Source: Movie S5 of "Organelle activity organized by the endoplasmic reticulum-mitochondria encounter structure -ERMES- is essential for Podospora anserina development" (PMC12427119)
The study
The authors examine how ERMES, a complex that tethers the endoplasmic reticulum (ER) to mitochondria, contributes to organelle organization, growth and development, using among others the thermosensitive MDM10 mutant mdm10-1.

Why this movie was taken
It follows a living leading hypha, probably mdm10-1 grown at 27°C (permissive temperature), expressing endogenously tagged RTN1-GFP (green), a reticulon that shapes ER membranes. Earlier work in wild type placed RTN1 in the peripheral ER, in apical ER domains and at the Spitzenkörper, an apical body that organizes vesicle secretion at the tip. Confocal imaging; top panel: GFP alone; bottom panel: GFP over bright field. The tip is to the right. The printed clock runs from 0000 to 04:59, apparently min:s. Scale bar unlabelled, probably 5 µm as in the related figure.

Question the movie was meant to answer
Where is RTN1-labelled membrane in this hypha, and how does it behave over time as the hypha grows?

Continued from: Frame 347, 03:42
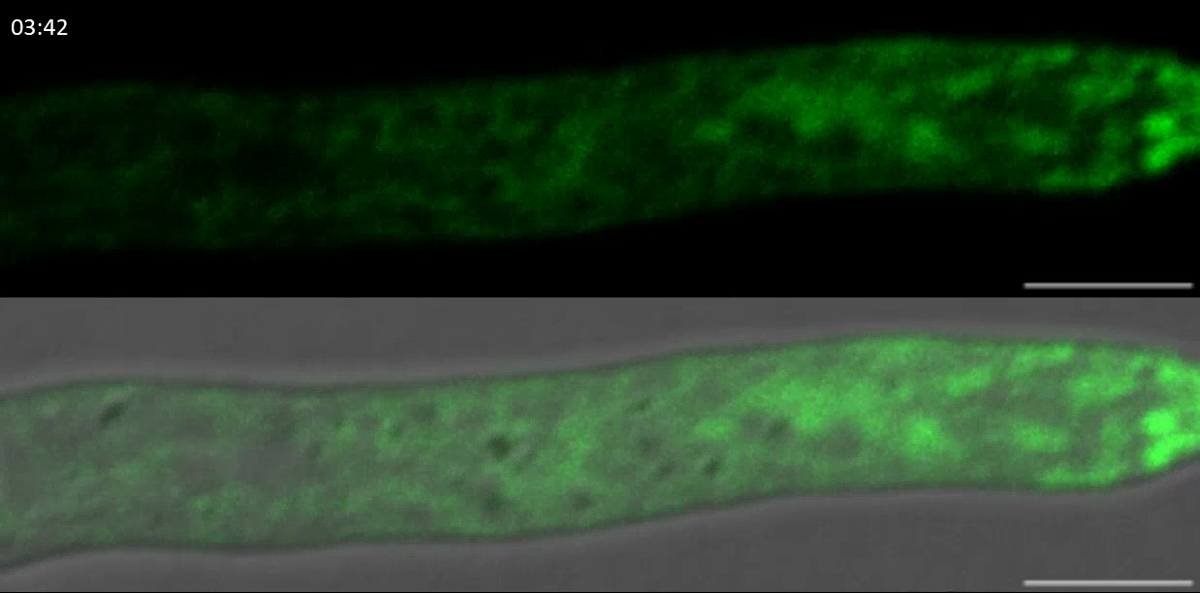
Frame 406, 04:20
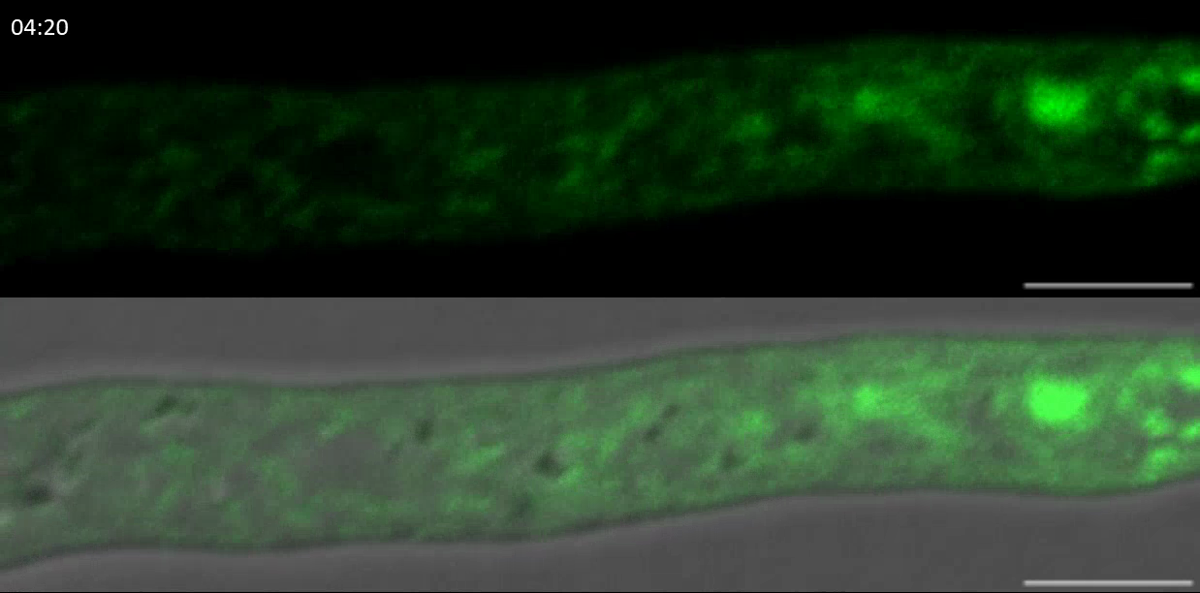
The subapical ER again gathers into a single dense cluster, this time more rounded than the earlier bars. The patchy RTN1-labelled ER near the tip first separates into several clumps by 03:55. One of them brightens again at 03:51-04:00 where the opposite-flank bar had faded, so that ER had recondensed or come back into focus rather than been lost; it dims again by 04:07. Neighbouring clumps nearer the shoulder appear to join into a bar a little over 2 µm long at 04:01, which tightens into a bright body about 1.7 µm across by 04:07. This speed favours gathering of existing membrane over new RTN1 synthesis. The body persists to 04:20, drifting rearward by about 0.3 µm.

The hypha has widened where it leaves the field, so its tip is still advancing, though its rate can no longer be measured. Ahead of the body, ER resolves into small knots around dark spaces, probably occupied by unlabelled organelles.

Farther back, the round RTN1-poor body advances about 2.3 µm and dark granules about 1.5 µm. The dim RTN1 mesh around them moves forward with them at about 2-3 µm/min, so the dense body is the exception in holding its place.

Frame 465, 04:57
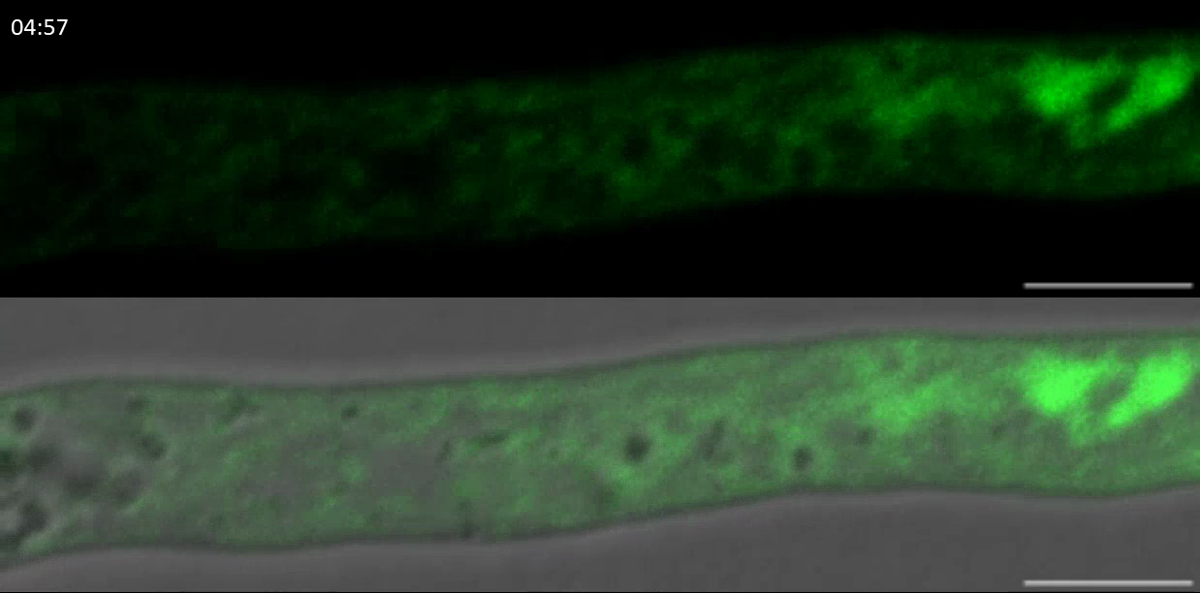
The subapical ER spreads out of its dense body and links, at least briefly, with neighbouring RTN1 clusters, which suggests these clusters are parts of one pliable network. By 04:26 the knots ahead of the body give way to a strand along the shoulder, which becomes a wedge by 04:38. The body stays nearly in place as it enlarges into a facing wedge. By 04:51 a dim bridge joins their inner ends around a dark cleft, perhaps occupied by an unlabelled organelle. Another strand reaches back to the older patch from about 04:30 to 04:45, then fades as the patch broadens and shifts forward by about 1 µm. Membrane flow through it is possible, but overlap in depth could also create such links.

Meanwhile the round RTN1-poor body advances about 2 µm and a dark granule about 2.5 µm, near the earlier tip growth rate. The RTN1 mesh in the same region moves forward at about 3 µm/min, and dark, vacuole-like bodies enter from behind. Cytoplasm, organelles and the fine ER network therefore move forward together while the dense clusters nearest the tip lag. The tip itself remains out of view.

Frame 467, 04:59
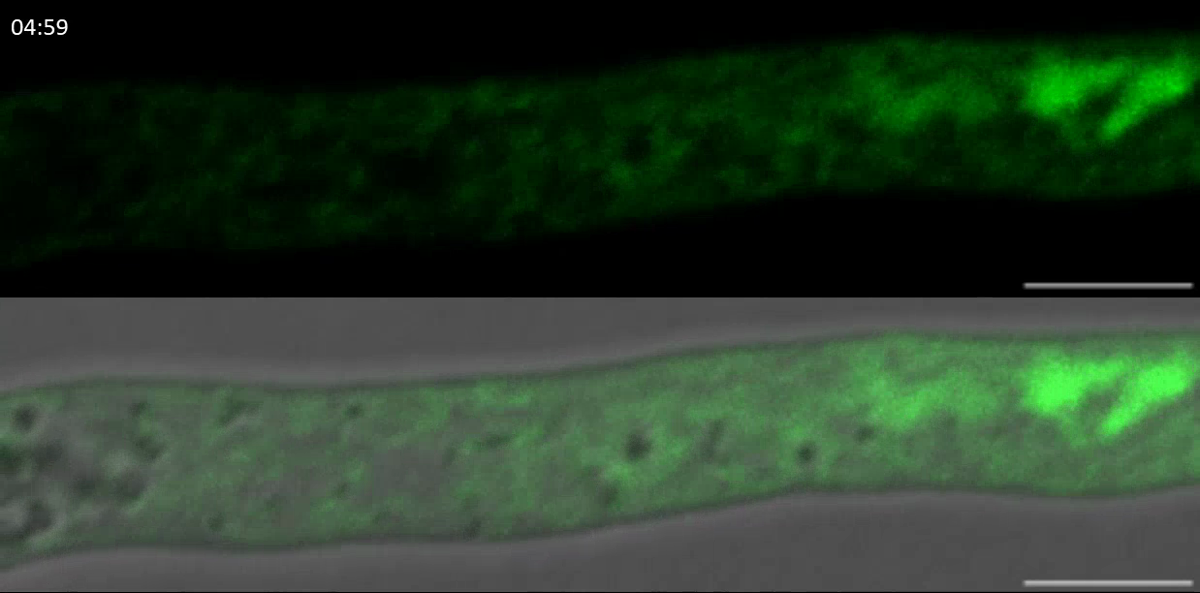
The system barely changes in these last two seconds. The two facing RTN1-rich wedges stay in place on the shoulder around their dark cleft. The forward wedge narrows slightly and the dim bridge between their inner ends grows fainter, so that link is probably transient or slipping out of focus. The older patch and the mesh behind it keep their general layout, and the granules move too little to judge.

Taken as a whole, the movie places RTN1-labelled ER in three pools that move differently: a shape-shifting apical pool that travelled with the tip while it was in view, dense subapical clusters that condense within seconds and then mostly hold their place, and a dim mesh farther back that advances at about 2-3 µm/min with the granules. Growth at about 4.3 µm/min continued through this remodelling, so a fixed ER arrangement is not needed for extension. Earlier work in wild type found similar RTN1-rich apical ER bodies, an RTN1 spot at the Spitzenkörper, and tip extension of about 4.2 µm/min [PMC8546617]. If this is mdm10-1 at permissive temperature, growth of this hypha and its apical ER clusters look broadly normal; whether the changeable apical cap is normal needs matched wild-type hyphae.

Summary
A hypha grows by delivering vesicles to its apex, while the ER behind it supplies proteins and lipids. RTN1-GFP marks the curved, reticulon-shaped part of that ER. The apex advanced about 11.8 µm by 02:45, a steady 4.3 µm/min if the bar is 5 µm, and reached the edge of view at about 03:28. RTN1 stayed enriched at the apex while it was visible, alternating between a cap and a more compact spot. Behind it, RTN1-rich ER repeatedly condensed into clusters. Two shoulder clumps joined into a bar by 01:07, a second bar formed by 01:54, another cluster separated from the apical zone by 02:45, and a bar on the opposite flank condensed by 03:15, faded after 03:31 and brightened again in place near 03:53. Clusters fell behind the tip and usually loosened, while granules, an RTN1-poor body and the fine RTN1 mesh farther back moved forward. A dense body formed by 04:07, then spread into one of two facing wedges by 04:38. Existing membrane was probably being rearranged, since new synthesis is unlikely to be this fast.

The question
The movie largely answers the question for this hypha. It places RTN1-labelled membrane in an apical pool, dense subapical clusters and a dim mesh farther back (0000, 01:43, 02:45), and each moves differently. The apical pool keeps up with the tip but changes shape within seconds. The clusters condense, stretch and, after some forward creep, hold their place or slip back. The mesh farther back advances at about 2-3 µm/min. Similar apical ER bodies that fuse and divide, an RTN1 spot at the Spitzenkörper and tip extension of 4.2 µm/min were reported in wild type [PMC8546617], so the clusters and growth rate are not signs of a defect. A companion movie of the study, apparently the same reporter in an unconfirmed strain, shows similar clusters but a compact apical spot that is always brighter than the ER behind it. Here the apical pool is about twice as large and often no brighter than the clusters. With one hypha each, unknown strains and imaging settings, and no mitochondrial label, this cannot be called an ERMES effect. After 03:28 the tip is cut off, and one optical plane cannot show whether clusters are connected or merely leave focus.

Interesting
1. RTN1-rich clusters repeatedly appear behind the tip, lag and loosen, which could reflect a cycle of ER packing and release. I am confident of the recurrence, less of its mechanism; the fading bar that brightened again shows that focus matters. Signal at a given distance behind the tip stays nearly constant, so bleaching is not the main cause of fading. Fast volumetric imaging with a luminal ER marker, plus photoactivated RTN1, would separate membrane flow from focus change; electron microscopy could show stacked sheets or bundled tubules.

2. Dense clusters stay put or drift back while the fine ER mesh, granules and the RTN1-poor body move forward, and loosened remnants appear to join that movement. Packed ER may therefore be held only temporarily. I am fairly sure of the different motions, unsure of anchoring. Mild microtubule or actin disruption, with nuclear and vacuolar markers, could identify the tether and the body.

3. The apical pool alternates between cap and spot without a detectable change in growth rate (about 3.5-4.8 µm/min in 10 s windows, with no clear relation to its width), so RTN1 shape and secretion may be loosely coupled. My confidence is moderate because this is one hypha without a vesicle marker. Many hyphae of wild type and mdm10-1, imaged with identical settings and a Spitzenkörper marker, would test whether a diffuse apical pool is a mutant trait.

